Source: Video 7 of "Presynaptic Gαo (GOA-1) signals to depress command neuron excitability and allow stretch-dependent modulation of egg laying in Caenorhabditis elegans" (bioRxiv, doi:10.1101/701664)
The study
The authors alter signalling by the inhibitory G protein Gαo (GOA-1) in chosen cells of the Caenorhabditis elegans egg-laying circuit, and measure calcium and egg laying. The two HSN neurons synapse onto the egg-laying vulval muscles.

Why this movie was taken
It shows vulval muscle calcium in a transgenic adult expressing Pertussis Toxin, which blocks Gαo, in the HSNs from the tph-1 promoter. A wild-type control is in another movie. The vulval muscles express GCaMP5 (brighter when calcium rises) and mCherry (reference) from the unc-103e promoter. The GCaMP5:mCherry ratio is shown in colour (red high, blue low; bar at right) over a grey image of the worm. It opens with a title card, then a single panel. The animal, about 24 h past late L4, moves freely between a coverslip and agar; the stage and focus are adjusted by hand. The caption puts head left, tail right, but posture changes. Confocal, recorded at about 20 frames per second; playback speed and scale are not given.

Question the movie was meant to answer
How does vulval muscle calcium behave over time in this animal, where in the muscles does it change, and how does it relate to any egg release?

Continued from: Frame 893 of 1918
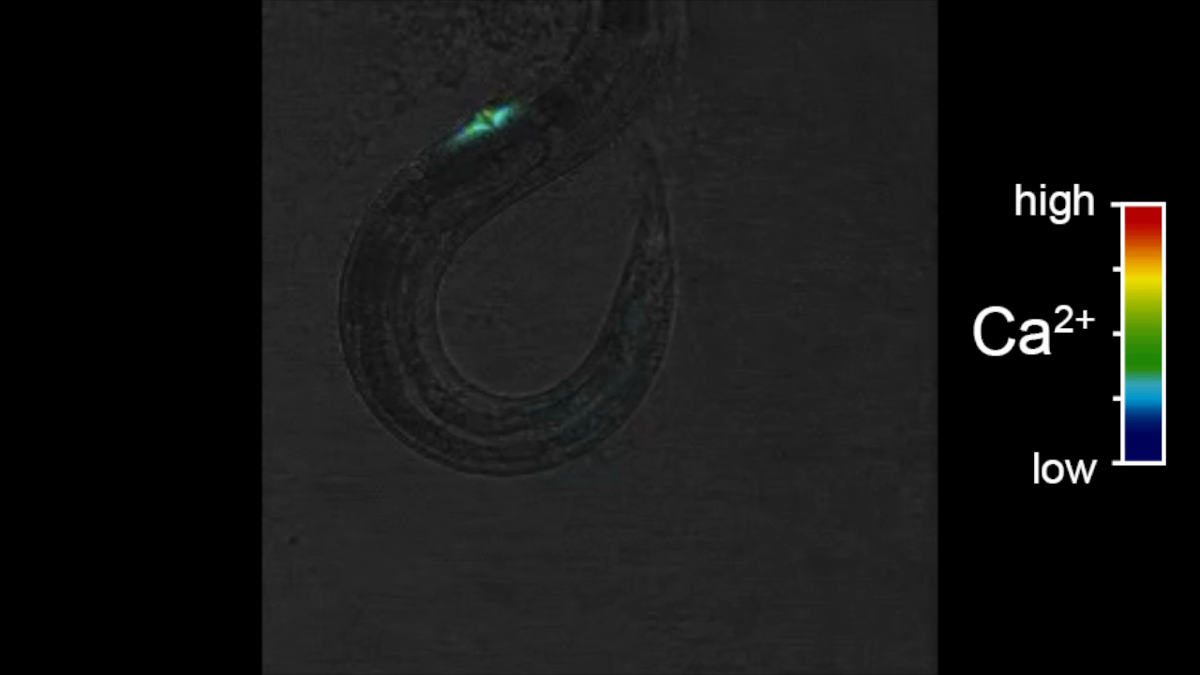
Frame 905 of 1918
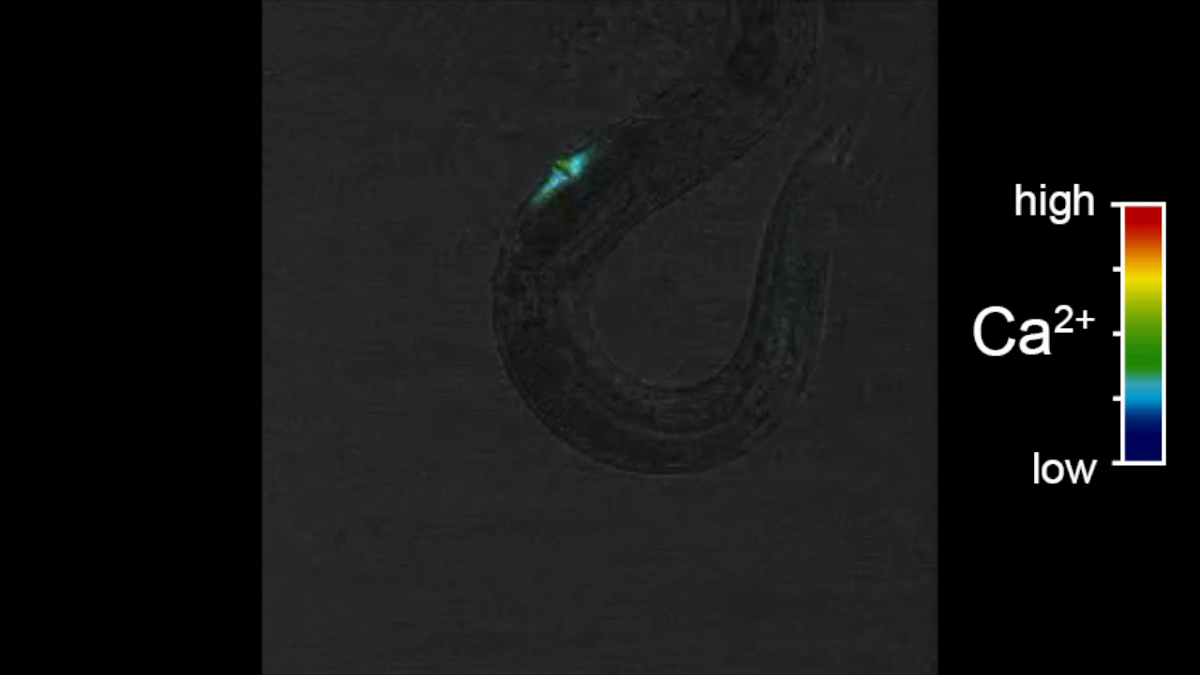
The vulval muscles are now in the quiet phase after their third transient, with calcium low and no new event starting. The anterior and posterior groups stay at similar low ratios and keep their elongated shape, so recovery and relaxation appear largely complete. The vulva moves closer to the outer curve of the bend behind it. Low calcium in this posture agrees with the pacing proposed earlier, although so short an interval adds little.

A small mid-scale signal persists at the slit while both wedges are low. It could be residual or local calcium where the muscles attach, and in other work HSN contacts lie close to the vulva. It is also where a thin muscle edge or background signal could distort the ratio, so I would not call it a twitch. Even if Gαo loss makes the HSNs release more, their output is not holding the whole muscle active here. No egg emerges.

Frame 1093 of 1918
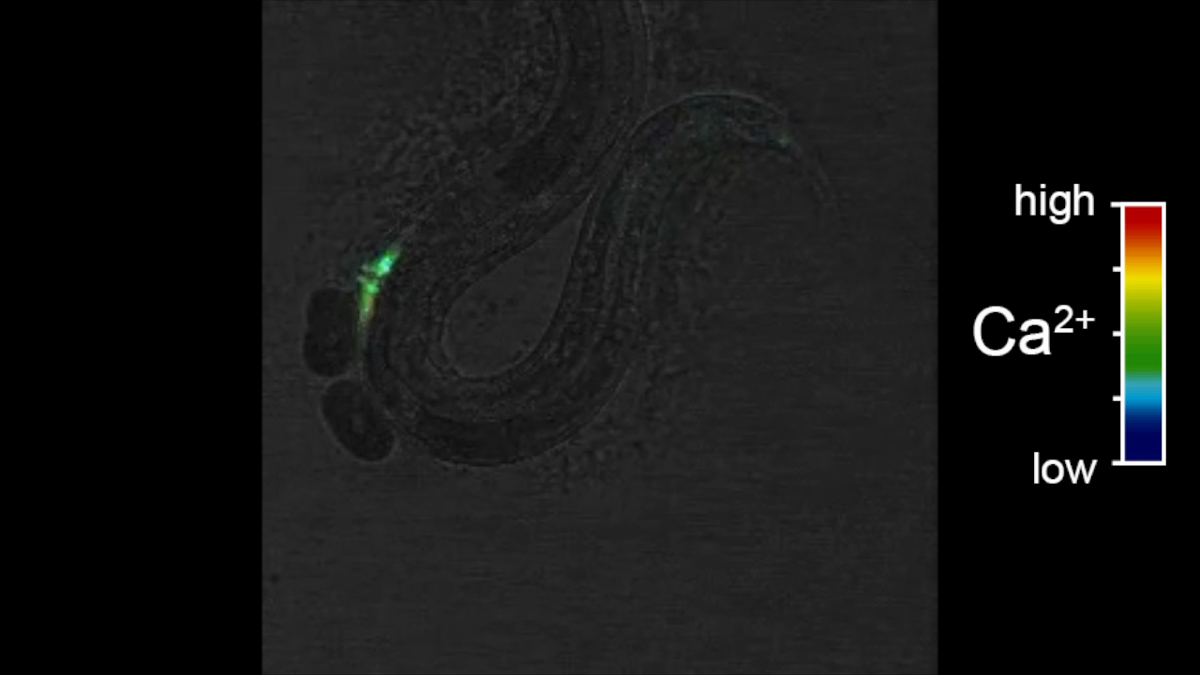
The egg-laying circuit now completes its task: a fourth transient drives both muscle groups to the top of the scale, the slit is pulled open, and two eggs are released. Calcium stays low at first, edging up in the posterior group, then both sides jump within a few frames and every visible part of the muscle nears the maximum, where earlier shared transients filled about two thirds of it at most. The groups become blunt blocks and move steadily apart, until the distance between their centres has roughly doubled; within the next four frames the slit has closed and both eggs lie outside. Calcium then clears, faster anteriorly, and is nearly at rest by now.

The earlier shared transients were therefore weaker and less complete, which may be why they opened nothing. In wild type, eggs come out only when vm1 and vm2 muscles contract together, which HSN transmitters promote [PMC6363226]; HSNs lacking Gαo inhibition probably favour this.

The embryos are very young: one shows a single large pale nucleus and the other two, whereas eggs in the wild-type control are finely divided into many small cells. Early-stage eggs are a known sign of hyperactive laying [PMC10823792], so these were probably retained only briefly.

The vulva is on the outside of a bend throughout. This need not argue against locomotion pacing: in wild type, laying transients start soon after the vulva is most relaxed, earlier than non-laying twitches [PMC5142809]. The vulva passes tailward beyond the eggs, then returns, indicating backward then forward movement.

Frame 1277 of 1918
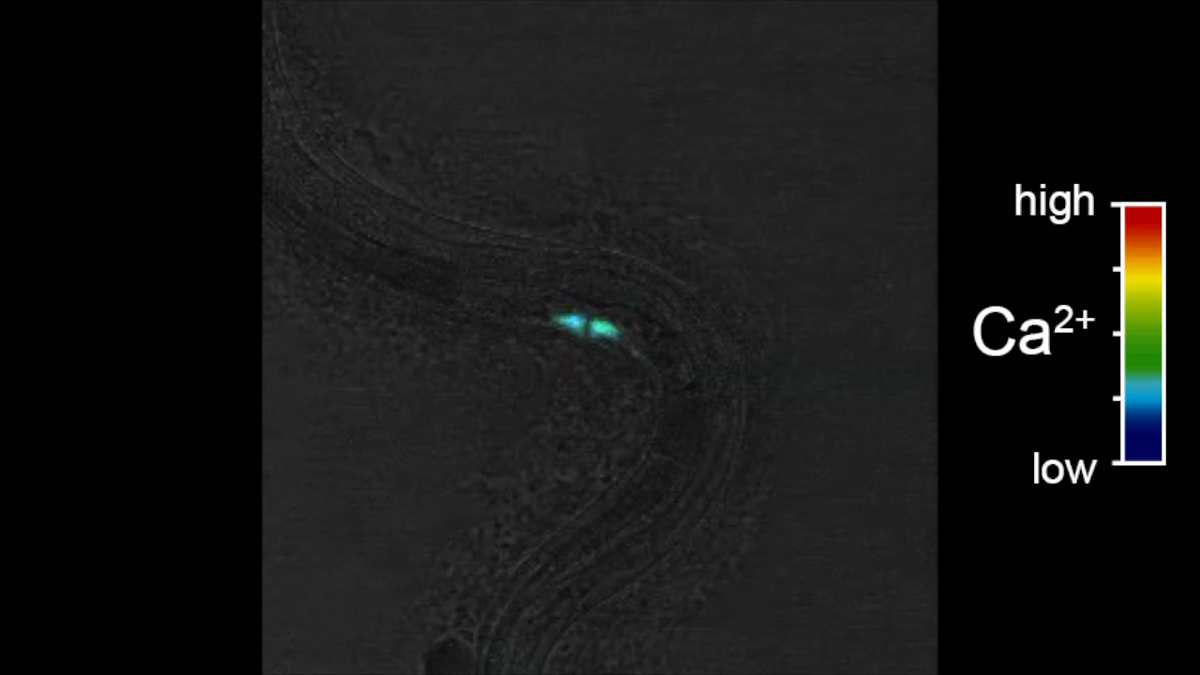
The vulval muscles fire again soon after laying, in a weaker event shared by both groups that expels nothing. From nearly complete recovery, the posterior group climbs first while the anterior stays low. The anterior then passes it, so that the posterior peaks near mid-scale and the anterior a little above, with higher patches along the muscle edges, and both fall to low ratios. Only the same two eggs are seen as the worm crawls forward and leaves them behind. The groups do not pull apart at the slit, so muscle that has just laid can still be excited without opening the vulva. HSNs lacking Gαo inhibition probably keep it responsive after release, though one such event cannot show that this is abnormal.

Calcium rises as the vulva leaves the outside of one bend and is already falling at the inside of the next ventral bend. This again fits locomotion-linked timing, perhaps as a bias and not a requirement. The muscles are most compact there despite falling calcium, so bending itself shortens them, and my earlier use of length as a sign of contraction was too confident.

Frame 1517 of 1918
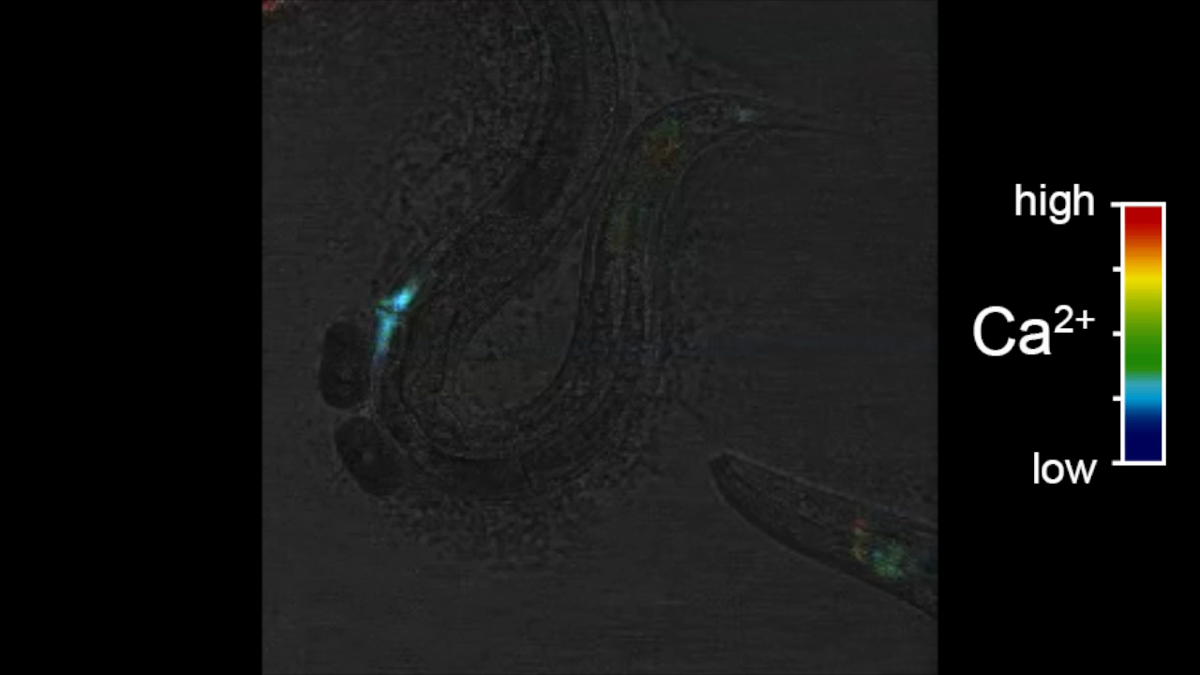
The vulval muscles pass through one brief activation, probably confined to the anterior group, and then stay quiet, with no further egg. From low calcium the anterior group climbs into the upper-middle range, highest at the slit, while the vulva lies on the inside of a ventral bend and the worm begins to back up. The posterior group is low while the anterior rises and low again a few frames later with the anterior still high; it is mostly out of view in between. To have joined, it would have had to fire and clear within about a dozen frames, faster than in any earlier transient, so a one-sided twitch is the better reading, though not certain. Excitation of one side therefore need not recruit the other.

Both groups then stay at low, equal ratios as the worm backs to its two eggs, passes them and moves forward again. Calcium remains low on the outer side of a deep bend, a posture similar to the one in which the eggs were laid. Posture alone therefore does not set muscle activity; a ventral bend may favour excitation without being required. HSNs lacking Gαo inhibition evidently still permit pauses, although their own activity is unseen.

A blunt head entering near the tail probably belongs to a second worm; the faint patchy signal in the head and tail is not vulval muscle activity.

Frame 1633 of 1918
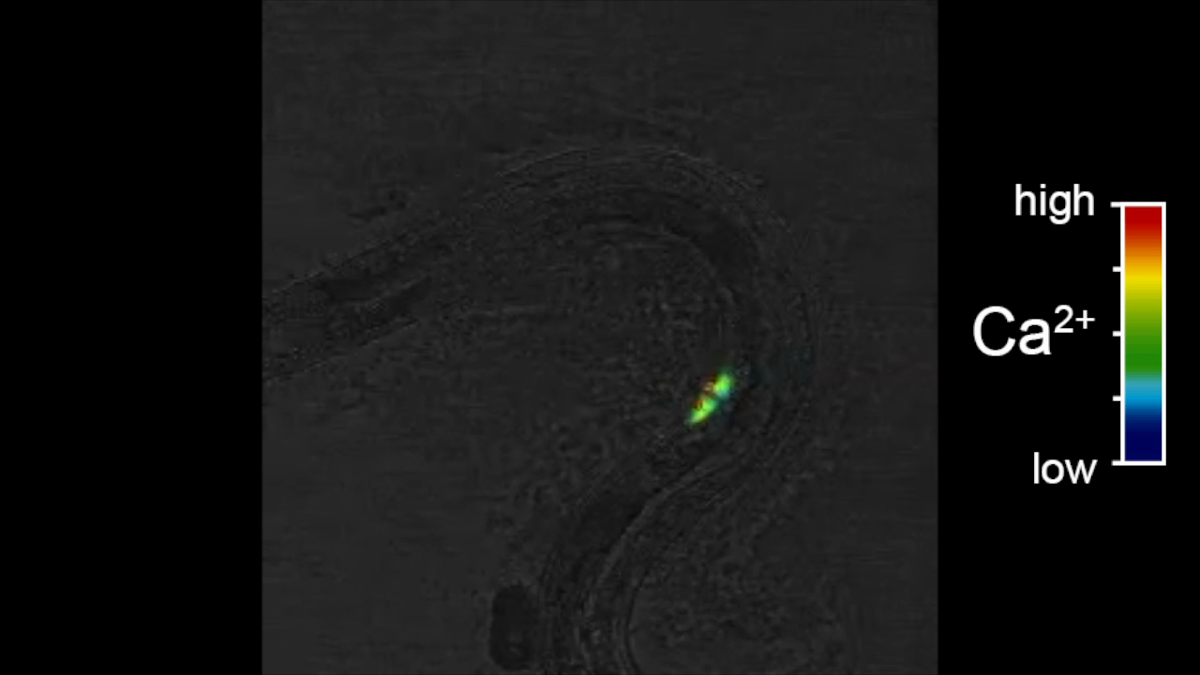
The vulval muscles end their pause with another strong transient, which starts in the anterior group and then recruits the posterior. The anterior muscles reach the upper range, highest at the slit, while the posterior ones are still low for some twenty frames. Both groups then stay high together before falling to mid-scale, with high patches lingering near the slit. The slit is not pulled open as it was at laying, and no new egg appears as the vulva leaves the laid eggs behind.

An anterior-only signal can therefore be the first stage of a joint event, but the brief one in the last interval ended without visible recruitment, so something besides anterior excitation decides whether the posterior joins. In earlier work gap junctions link vm1 and vm2 cells, but the anterior and posterior sets are not physically connected and are coordinated by HSN release onto both [PMC6363226]. The delay here is therefore better explained by inputs reaching each side in turn than by direct spread from muscle to muscle. HSNs lacking Gαo inhibition may make recruitment of both sides more likely.

Calcium rises as the worm crawls forward and the vulva leaves the outer bend, and falls once it lies inside the ventral bend. This again supports locomotion-biased timing, and here part of the shortening may be bending.

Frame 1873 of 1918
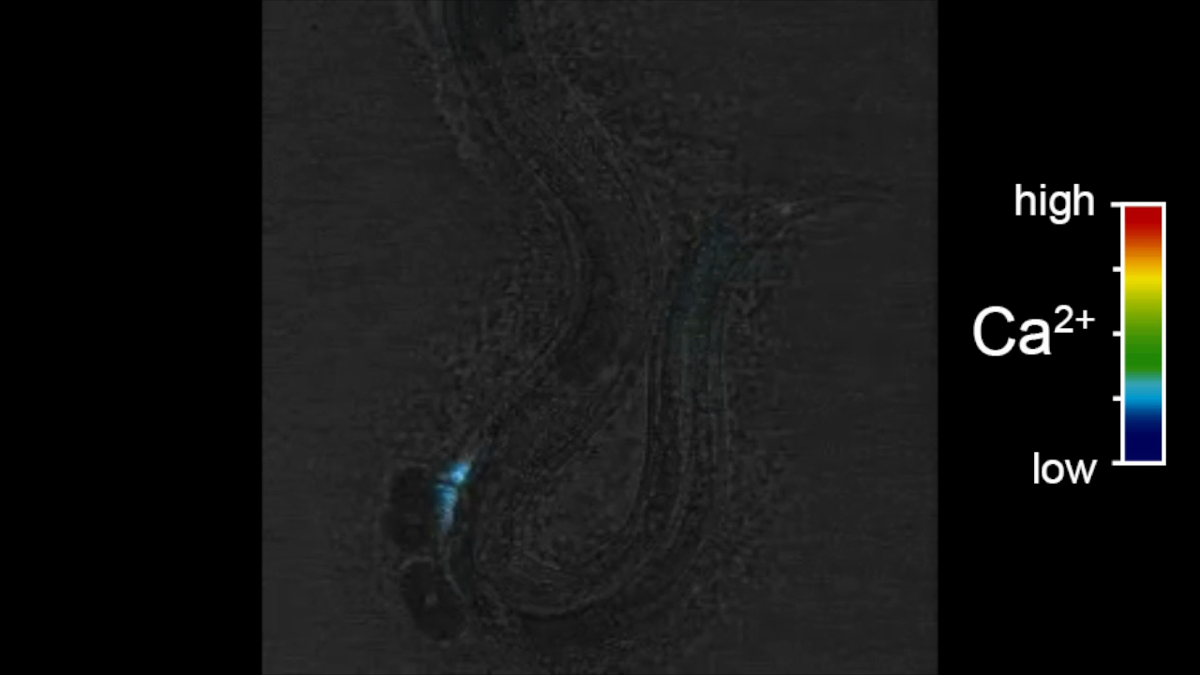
The vulval muscles finish the shared transient together, then the anterior group fires once more on its own before a long rest. Both sides fall close to rest; the anterior then climbs again to above mid-scale, highest beside the slit, while the posterior stays low in full view. The anterior subsides without recruiting it. This is the clearest one-sided event so far: calcium in one set of muscles can rise and clear without the other, as expected of a twitch and not of a laying contraction. Raised HSN output, if present, does not by itself force the two sides to act together.

The vulva stays in nearly the same ventral bend through this second rise and its decay, so calcium changes without an obvious change of posture. The worm then backs up, carrying the vulva past its two eggs onto the outside of a deep bend, and crawls forward until the muscles again lie beside them. Ratios stay low and equal throughout, and no third egg appears. Forward movement off the outer bend preceded earlier transients but has not yet started one here, so locomotion probably biases timing without dictating it.

HSNs lacking Gαo inhibition thus accompany repeated transients, shared or one-sided, separated by real rests, not a lasting plateau. Only one was visibly linked to laying, and it was the one that filled both groups completely.

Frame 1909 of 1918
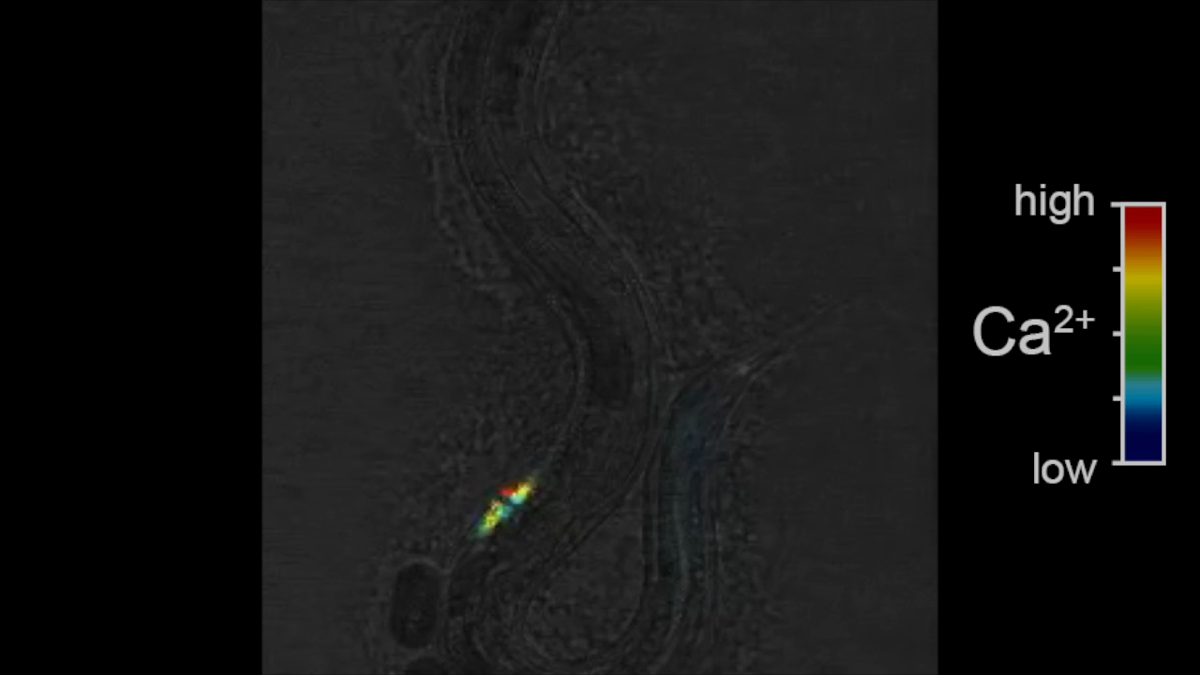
The vulval muscles end their rest with another strong transient, recruited from anterior to posterior. Both groups stay low as the worm crawls forward off its eggs; then the anterior group jumps to the upper range, highest near the slit, while the posterior is still low. The posterior follows after about a dozen frames, reaching mid-scale with patchy higher ratios. This repeats the anterior-first order of the last shared transient, which also came during forward crawling, whereas transients during backing, including the one that laid the eggs, tended to begin posteriorly. The leading side may therefore depend on which way the bending wave reaches the vulva, with shared HSN signalling making both sides likely to respond.

The rise begins as the vulva leaves the outer bend and approaches the inside of the next ventral bend. The forward movement I said had not triggered a transient was thus followed by one after a delay, strengthening locomotion-biased timing. HSNs lacking Gαo inhibition probably keep the muscles ready to respond.

No new egg is visible, but the recording is fading out with calcium still high, so whether this event expels one remains unknown.

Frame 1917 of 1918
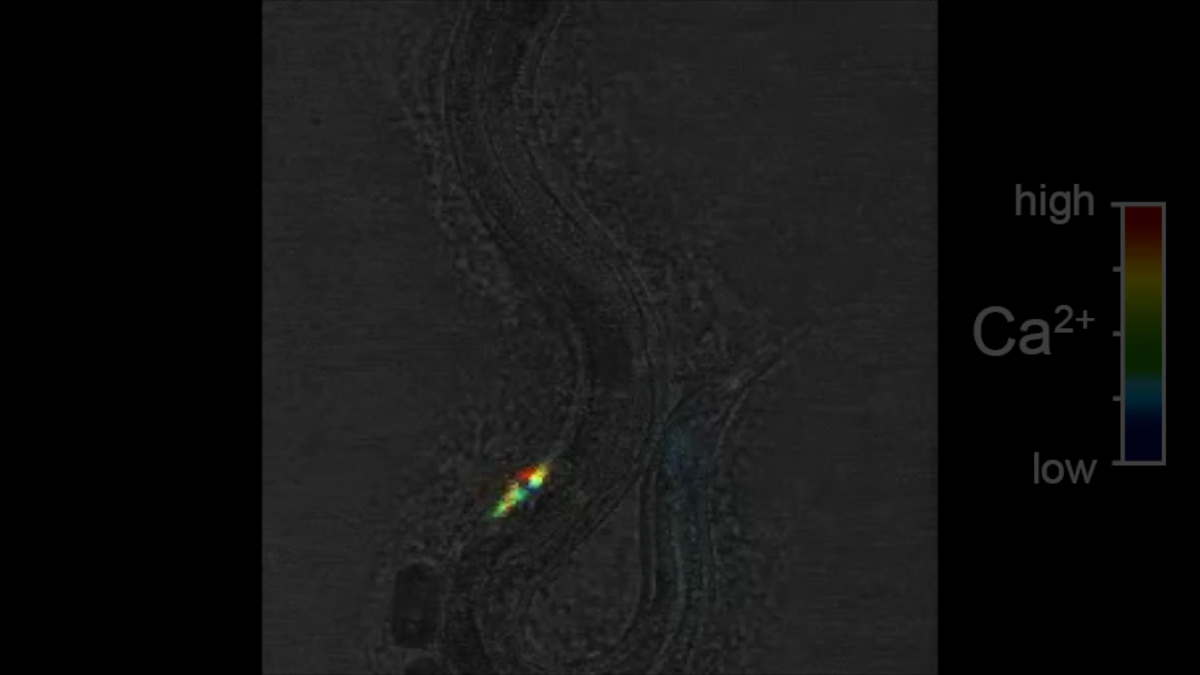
The vulval muscles keep both groups active to the last frames, so this transient is cut off before it recovers. As the worm creeps forward from its laid eggs, the anterior group holds the upper range, and the posterior stays patchy around mid-scale. No new egg appears at the slit, so whether this event would have become expulsive cannot be known. The fading scale is a display effect and not falling calcium.

Over the whole movie, the muscles fire repeated transients, mostly shared but some anterior only, often strongest near the slit, with real rests between them. Only one was visibly linked to laying: the one in which both groups filled to the top of the scale and pulled the slit open, releasing two very young embryos. HSNs lacking Gαo inhibition probably keep the muscles excitable, while locomotion-linked input biases when they fire and full recruitment of both sides decides whether anything comes out. HSN activity was never seen directly, and this clip was chosen from an active laying state, so showing that the muscles fire too often needs longer recordings that include quiet periods, compared with wild type.

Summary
The vulval muscles open the egg-laying slit when calcium rises in the anterior and posterior groups together. HSN transmitters make these muscles more excitable, and Gαo normally restrains the HSNs. After the title card, the muscles appear near rest by frame 121 and show about nine activations by frame 1917: seven shared, one probably and one clearly confined to the anterior group. The first (about 273–357) is mainly anterior. The second begins in the anterior group near 565 and is shared from about 641; the third runs from about 793 to 873. None of these expels an egg. Between about 969 and 1061 both groups fill to the top of the scale and move apart, and two eggs are outside by 1021. A weaker shared event follows (1125–1201), then a brief, probably anterior one (1333–1357), a strong shared one (1529–1641), an anterior-only one (1653–1681), and a last, cut off at the end. Calcium returns close to rest between almost all of them, so HSNs lacking Gαo inhibition probably promote recurrent firing without holding the muscles active. Playback speed is unknown, so frames cannot be converted to seconds.

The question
The movie largely answers the question for this animal. Calcium rises in repeated transients, usually in both groups and often highest near the slit, with real rests between (905, 1517, 1873). One group usually leads, and the anterior can fire alone. Only one transient is linked to laying: every visible part of both groups nears the maximum, the distance between their centres roughly doubles by 1017, and four frames later two eggs are outside and the slit is closed. The other completed transients are weaker or less complete and expel nothing; the last is unresolved. The movie does not show that Pertussis Toxin raises the rate: the wild-type control, also taken in an active laying state, is at least as active, and eggs appear during its near-maximal transients. The effect has to be tested over longer recordings that include quiet periods.

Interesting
1. The two embryos are very young when laid, with one or two large nuclei visible, whereas eggs in the wild-type control are divided into many small cells. Early-stage eggs mark hyperactive laying [PMC10823792], so this may be the clearest sign here of HSNs freed from Gαo inhibition. Confidence is moderate, from two eggs in one worm. Staging freshly laid eggs and counting retained ones in many animals would test it.

2. Only complete activation of both groups opens the slit. This agrees with work showing that eggs are released only when vm1 and vm2 contract together [PMC6363226]; egg supply may also matter. Confidence is high for the match here and moderate for the cause, since this view cannot separate vm1 from vm2 and some near-maximal wild-type transients expel nothing visible. Focusing laterally on individual muscles while imaging uterine eggs would test it.

3. The leading side seems to follow the direction of crawling: posterior first in three events during backing (before 361, 841 and 1093), anterior first in three during forward movement (before 601, 1633 and 1909), with two exceptions (1125, 1333). The anterior and posterior muscles are not physically connected [PMC6363226], so a bending wave reaching them in turn could explain the delay. Confidence is low. Measuring lead time against crawl direction in many animals, and silencing the motor neurons of each direction, would test it.

